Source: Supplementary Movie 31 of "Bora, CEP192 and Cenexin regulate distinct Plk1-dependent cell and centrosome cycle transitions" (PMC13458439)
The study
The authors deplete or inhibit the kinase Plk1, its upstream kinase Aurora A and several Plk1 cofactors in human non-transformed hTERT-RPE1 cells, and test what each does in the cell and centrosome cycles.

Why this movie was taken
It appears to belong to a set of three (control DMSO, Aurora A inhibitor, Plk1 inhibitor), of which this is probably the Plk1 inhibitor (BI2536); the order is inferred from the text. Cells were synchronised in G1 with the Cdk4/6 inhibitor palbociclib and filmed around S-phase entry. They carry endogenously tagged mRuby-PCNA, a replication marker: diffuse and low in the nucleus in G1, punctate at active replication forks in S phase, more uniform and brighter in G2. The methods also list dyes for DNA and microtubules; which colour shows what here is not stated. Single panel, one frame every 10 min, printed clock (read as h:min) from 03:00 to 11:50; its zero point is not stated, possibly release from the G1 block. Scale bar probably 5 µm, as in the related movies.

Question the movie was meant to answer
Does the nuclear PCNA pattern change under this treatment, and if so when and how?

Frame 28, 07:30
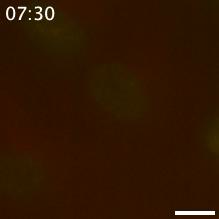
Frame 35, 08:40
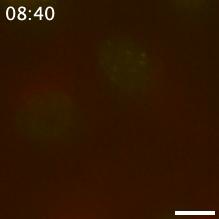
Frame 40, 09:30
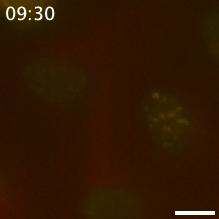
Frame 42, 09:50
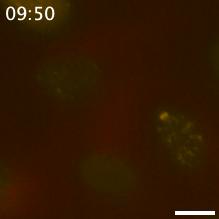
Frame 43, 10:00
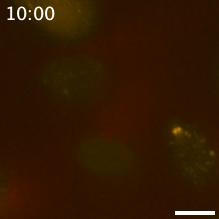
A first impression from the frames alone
From a diffuse to a late-S-like PCNA pattern in under three hours. The frames show a nearly diffuse nucleus at 07:30, clear foci by 08:30, many coarse foci by 09:30, finer foci with a bright rim spot at 09:40-10:00, and few bright spots at 10:10. In human non-transformed cells S phase usually takes many hours, so this visible sequence is short. The simplest inference is that the nucleus called G1-like was already replicating at sites too small or dim to resolve, which would fit its slow brightening since about 05:00. If so, 'diffuse' in this movie does not mean G1, and S-phase entry times read from foci are late. A truly shortened S phase, for example with many origins firing at once, or an abnormal PCNA loading pattern, is less likely but more important. Nuclear tilt may speed up the apparent ending.

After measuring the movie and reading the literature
A dim nucleus quickly gains coarse replication spots
One dim, even-looking nucleus gains clear DNA-replication spots and a coarse pattern in about 70 minutes; it may have begun copying earlier with spots too faint to see, a limit already described for this reporter, but this movie cannot test that.

PCNA gathers at replication forks, so an S-phase nucleus passes from many tiny points to fewer coarse patches. The first reader saw one Plk1-inhibited nucleus go from diffuse to late-S-like in under three hours, and suggested that 'diffuse' does not mean G1.

What could not be tested comes first. No EdU and no raw stacks are available, and the one proxy, fine texture before 08:20, came out negative: at 07:40-08:00 the nucleus is as smooth as other smooth nuclei in the movie. Hidden replication is therefore proved in 0 of 1 tracked nuclei.

The onset is real in that nucleus. Texture rises from 08:20 and is five-fold higher by 09:30, with coarse foci and a rim spot. A second nucleus follows the same order by eye. The ending is not real: the nucleus leaves the frame from 10:00 and its rim spots persist. The sequence seen is early to mid or late pattern, not a complete short S phase.

Two things favour earlier replication. The tracked nucleus brightens 1.9-fold from 05:00 to 08:00 with steady edge sharpness; the paper that built this reporter uses that rise as its S-onset mark and warns that first foci are hard to see at low resolution. And one nucleus in the Aurora A inhibitor movie shows only late-type foci for about 110 minutes between diffuse and uniform states.

Several measurements go against it. The second Plk1i nucleus is nearly flat before its foci. The DMSO grain that I first read as a long early stage overlaps a smooth neighbour, and its visible pace, clear texture by 05:10 and coarse by 06:30, is similar to that under inhibitor. HeLa early S takes only 86 minutes, so an ordinary entry near 08:15 explains the pace. I put hidden early S at 45%, ordinary entry at 40%, focus effects at 10% and a truly altered S phase at 5%.

The source paper appears to show this cell in Fig 5E, with a coarse foci panel at 09:30. It times entry by hand from foci, and its 3.88 h control S phase is short beside 7.6-10.1 h in a study including RPE. It does not discuss missed early foci in the passages read.

The detection limit is already known for this reporter. What is left is an untested doubt: whether some of the reported entry delay is late detection. One or two cells in compressed video cannot settle it; EdU in diffuse nuclei, compared between DMSO and inhibitor, would.

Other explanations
(A) Ordinary S entry at about 08:10-08:20, about 40%. FOR: HeLa early S is 86 min and mid S 102 min, so a mid-S pattern 70-110 min after first foci is normal; no excess texture at 08:00; the DMSO nucleus has a similar visible pace. AGAINST: early brightening in 1 nucleus; RPE S phase is usually longer. (B) Shortened S or abnormal PCNA loading under Plk1 inhibition, about 5%. AGAINST: the paper plots longer S after siPlk1 and fewer foci with Plk1i; the end is not seen. FOR: none beyond pace. (C) Focus or tilt making the onset look abrupt, about 10%. FOR: widefield, sharpness rises at 09:30-09:50 (0.18-0.21). AGAINST: sharpness steady through 09:10 while texture already rises. Frame exit is near certain for the apparent ending. (D) Rim spot as abnormal aggregate: unlikely; similar single rim spots in DMSO and siControl nuclei. The inactive X is a plausible identity, inferred only (mouse data).

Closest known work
Nearest: PMC5464964 (opened): same endogenous mRuby-PCNA in RPE-1; says first small foci are needed to time S onset and are challenging at lower resolution, and uses the intensity rise instead. Same limitation and reporter; differs in having no Plk1 inhibition. Left as new: only the untested question of whether this limit biases the Plk1i delay. PMC3447815 (opened): HeLa, endogenous PCNA, same order of patterns, early 86, mid 102, late 244 min; makes the pace here look ordinary. PMC6423720 (opened): PCNA-mCherry, S 7.6-10.1 h across RPE, U2OS, H9. PMC11514477 (opened): inactive X replicates synchronously in mid S in mouse cells. PMC11311332 and PMC4448323 listed only, not opened.

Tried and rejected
Texture test for hidden foci: detects visible foci (positive control: frames 35-42 and late DMSO frames) but is negative before 08:20 and cannot separate the fainter stages from smooth nuclei. My earlier reading that DMSO shows a 3-4 h fine-grained stage rested on the eye and is withdrawn. The siPlk1 grain before 06:40 (SD/mean 0.10-0.13, against 0.076 when uniform at the end) is suggestive only, since it is as high in the first frames. First segmentation failed on the dimmest frames and where a neighbour merged. Later second-cell values are contaminated by that neighbour. End of S at 10:10 rejected as edge exit. Frame 1 has a different display level. Literature search for EdU before visible PCNA foci found no direct test. In Movie 30 I did not measure whether the final uniform nucleus is brighter, as G2 should be.

